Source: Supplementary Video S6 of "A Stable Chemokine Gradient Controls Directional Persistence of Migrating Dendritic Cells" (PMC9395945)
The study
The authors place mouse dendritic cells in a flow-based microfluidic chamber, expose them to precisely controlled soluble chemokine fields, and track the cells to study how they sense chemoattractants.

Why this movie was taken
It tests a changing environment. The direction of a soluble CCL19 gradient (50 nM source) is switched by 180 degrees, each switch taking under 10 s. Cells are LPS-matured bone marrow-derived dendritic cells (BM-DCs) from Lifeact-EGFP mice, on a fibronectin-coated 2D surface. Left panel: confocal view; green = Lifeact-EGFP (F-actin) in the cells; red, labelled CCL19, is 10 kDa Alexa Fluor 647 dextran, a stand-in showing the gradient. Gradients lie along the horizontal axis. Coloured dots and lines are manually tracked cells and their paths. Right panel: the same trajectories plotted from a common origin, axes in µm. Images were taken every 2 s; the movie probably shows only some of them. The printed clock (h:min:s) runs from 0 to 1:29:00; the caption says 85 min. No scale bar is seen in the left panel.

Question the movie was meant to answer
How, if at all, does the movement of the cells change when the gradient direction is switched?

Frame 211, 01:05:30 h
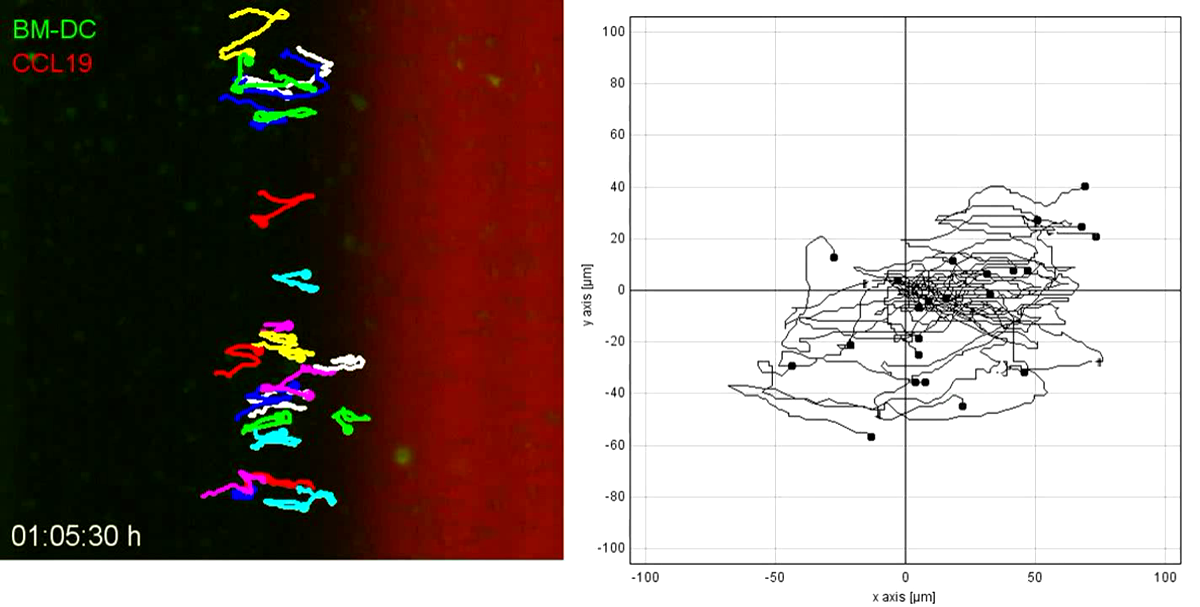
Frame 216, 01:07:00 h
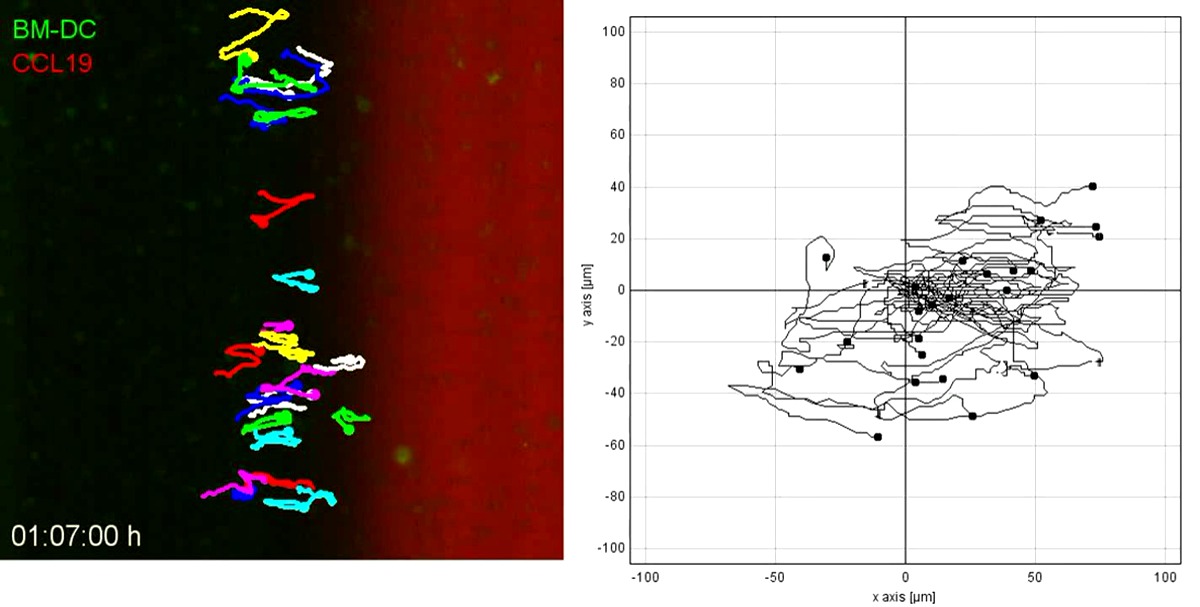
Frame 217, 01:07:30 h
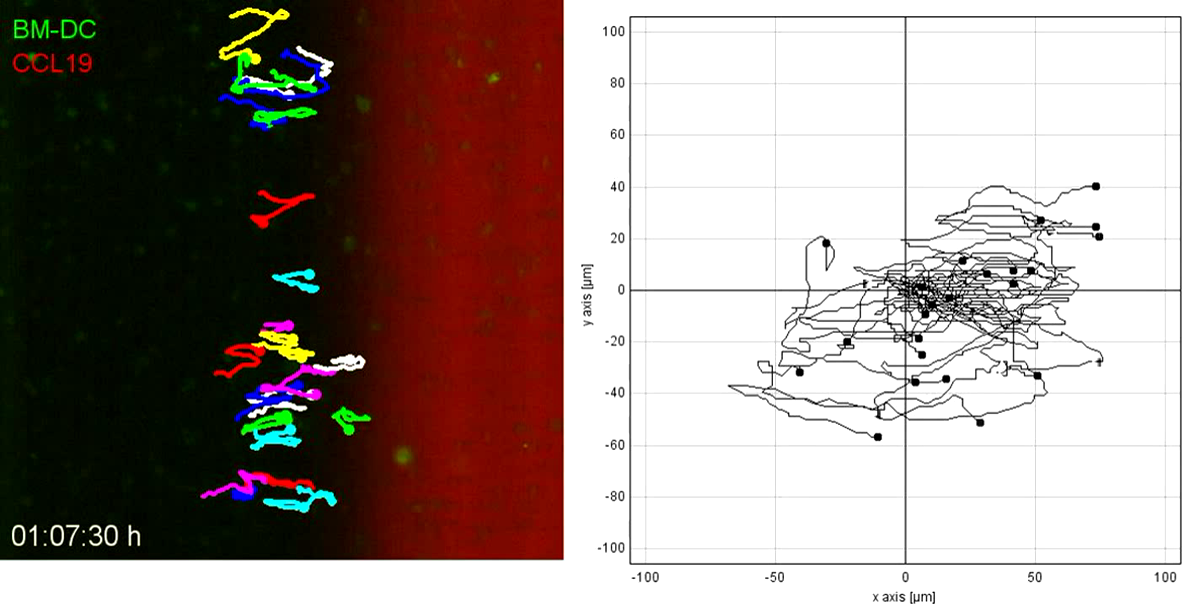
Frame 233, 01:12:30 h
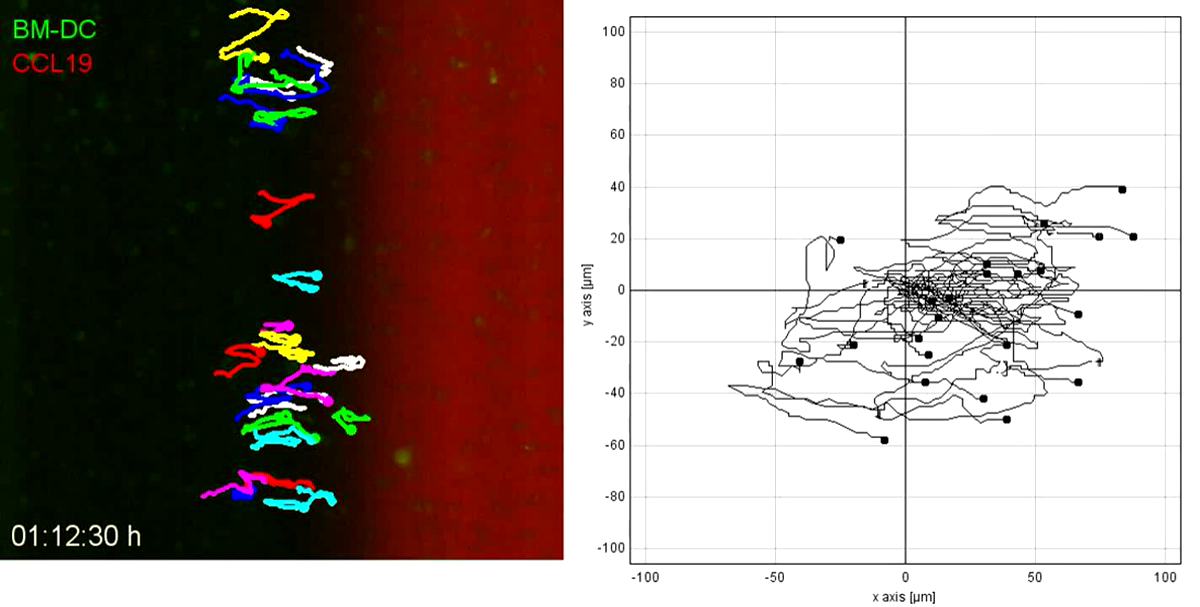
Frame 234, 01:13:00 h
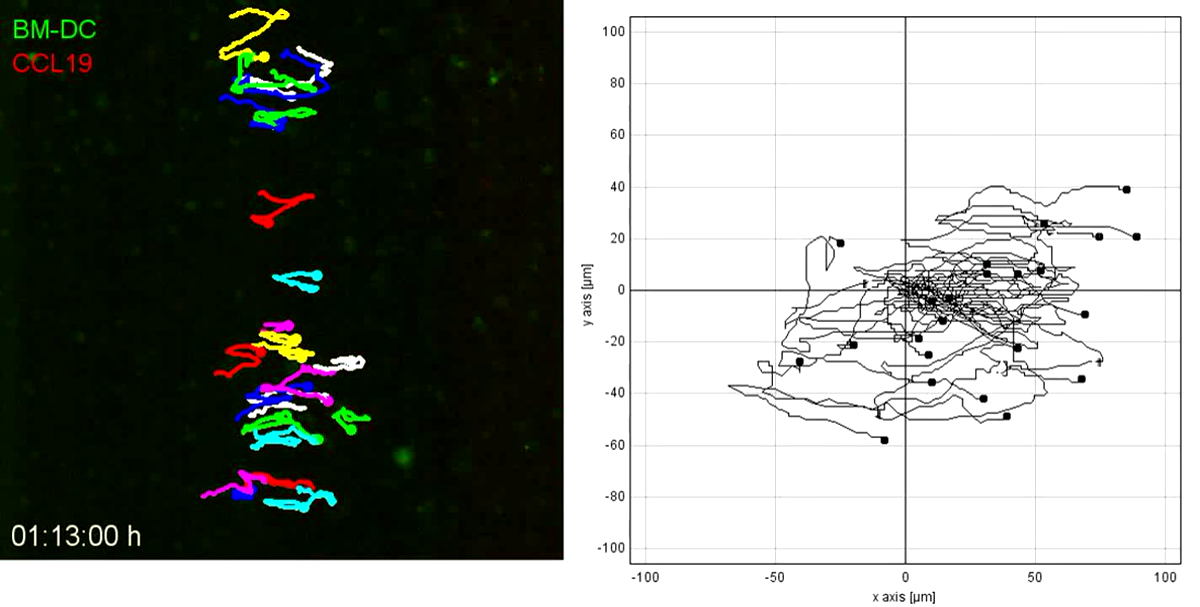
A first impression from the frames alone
Tracks converge into pairs that then move, persist and retreat together, also after the cue is gone. From about frame 195-203 two track ends nearly coincide and stay within about a cell diameter to the end. They advance together, overshoot together after withdrawal, then drift back together. A second pair converges by about frame 228, then bends sideways side by side after CCL19 is removed, while most single cells are nearly still. Several of the clearest post-withdrawal movements in the notes (the leader's advance and drift back, the sideways curve, a retreat of about 15 µm) appear to belong to these paired tracks. The convergence and shared paths are seen. Contact-based following, mutual attraction or adhesion between mature dendritic cells is inference. The dull alternative is serious: faint Lifeact could let two manual tracks lock onto one cell, so that one behaviour is counted twice.

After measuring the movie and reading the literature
Paired cell tracks may be double-counted cells
Two pairs of hand-drawn cell paths merge and then move almost as one, closer together than one cell is wide, so one cell marked twice is the likeliest explanation, but the markers hide the cells and the movie cannot show how many cells lie underneath.

The test that would decide this, counting cell bodies in overlay-free images, could not be run. Two tracks on one cell were directly shown in 0 of 2 pairs. What follows is the likeliest reading, not a demonstration.

In this movie dendritic cells climb a CCL19 gradient that is reversed twice and then withdrawn. Positions rebuilt from the plot confirm that both pairs converge (2 of 2). White and magenta fall from 9.7 µm apart at frame 180 to 3.5 µm at 188, then keep medians of 2.3-4.9 µm (max 7.2) for half an hour. Green and cyan stay 5-8 µm apart over frames 230-248, then widen to 12.6 µm. Only white/magenta retreats. Step vectors correlate at 0.86 and 0.89, above all 78 comparison pairs (max 0.64, or 0.70 late). That comparison was not filtered by distance, single axes in it reach 0.93-1.00, and white/magenta at one-frame lag reaches only 0.59/0.51.

A dendritic cell is roughly 15-19 µm wide in Video 5, and the authors treat 15 µm as less than a cell. Markers 2-5 µm apart on one path, tip and retreat are most simply one cell marked twice. Tracked cells started at least 13.9 µm apart; four pairs end closer, some with weak colour matches. In green/cyan one bright Lifeact front leads both markers while another body stays beside the path, as if one marker had left its cell. That is seen in 1 of 2 pairs, and its meaning is inferred.

Against this, a faint extra patch lies near green around frames 242-255, 12.6 µm would fit two touching cells, and markers about 12 µm wide hide bodies. My automatic count found one peak in 19 pair frames, so its silence is uninformative. Video 3 also has converging manual tracks, with markers about 16 px apart and a body visible at least at one.

Late movement is not special to the pairs. Of 13 other unbroken tracks, 11 moved 8.2 µm or less, but red, without a close partner, moved 19.5 µm and blue 17.3 µm.

The passages and figures I saw do not plot S6 or mention pairs; Figures 1, 2, 3, 5 and Image1 were not opened. User error in manual tracking is known (PMC2858025).

Verdict: convergence confirmed; attraction or contact-following unsupported, not excluded; duplicate tracking about 0.65. For these two pairs only, the late trajectories should not be treated as independent cells until the raw stack is checked.

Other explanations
1. Two cells overlapping or in contact and travelling together: about 0.20 overall (0.35 for green/cyan). For: dense culture, close groups in Video 3, 12.6 µm final spacing, extra faint patch near green. Against: white/magenta medians of 2-5 µm leave no room for side-by-side bodies, though not for overlapping ones. Test needed: overlay-free frames; not available.
2. Independent cells funnelled by the same cue: about 0.10. For: shared gradient, moderate 1-frame correlation. Against: 4-frame vector correlations above all 78 comparison pairs, and shared motion after withdrawal. Test needed: correlation against distance for equally exposed cells; only an unfiltered version was run.
3. Mutual attraction or leader-follower guidance: about 0.05. No evidence separates it from 1; a track with no close partner moved 19.5 µm after withdrawal. Test needed: two differently labelled populations; not available.
4. Display artefact: low, since the near-coincidence appears in both panels.

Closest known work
Nearest opened: PMC2858025 (passages). Same: it quantifies user-dependent error in manual tracking, using ImageJ plugins. Differs: pancreatic cells; the swap errors it counts are those of its automated tracker, and the passages read do not describe two manual tracks settling on one cell. What is left as new is only a probable instance of tracking error in this movie, not biology.
PMC9395945 (source, opened): same movie, pairs not mentioned.
Seen only as search openings: PMC6783514 (dendritic cell clusters depend on dish surface); PMC5098208 and PMC9234131 (dendritic cell chemokine devices). Four searches returned no report of paired co-migration of mature dendritic cells after CCL19 withdrawal; the search was limited.

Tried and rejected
Backward linking of plot dots lost the key tracks; replaced by guided tracking and short backward tracking. A check's white (before 240) and magenta tracks were held or on wrong dots and were discarded. Body counting fails beside overlays. White/magenta raw Lifeact is too faint and covered. Repeated plot frames recur every 2-3 frames through the movie, with most of the last nine unchanged; they do not create convergence. Not run: body count in overlay-free images, distance-binned correlation, time-shuffled pairs, merge counts over time, following blue/green and blue/red back to where they met. My first draft misquoted the Video 3 marker spacing; corrected here.

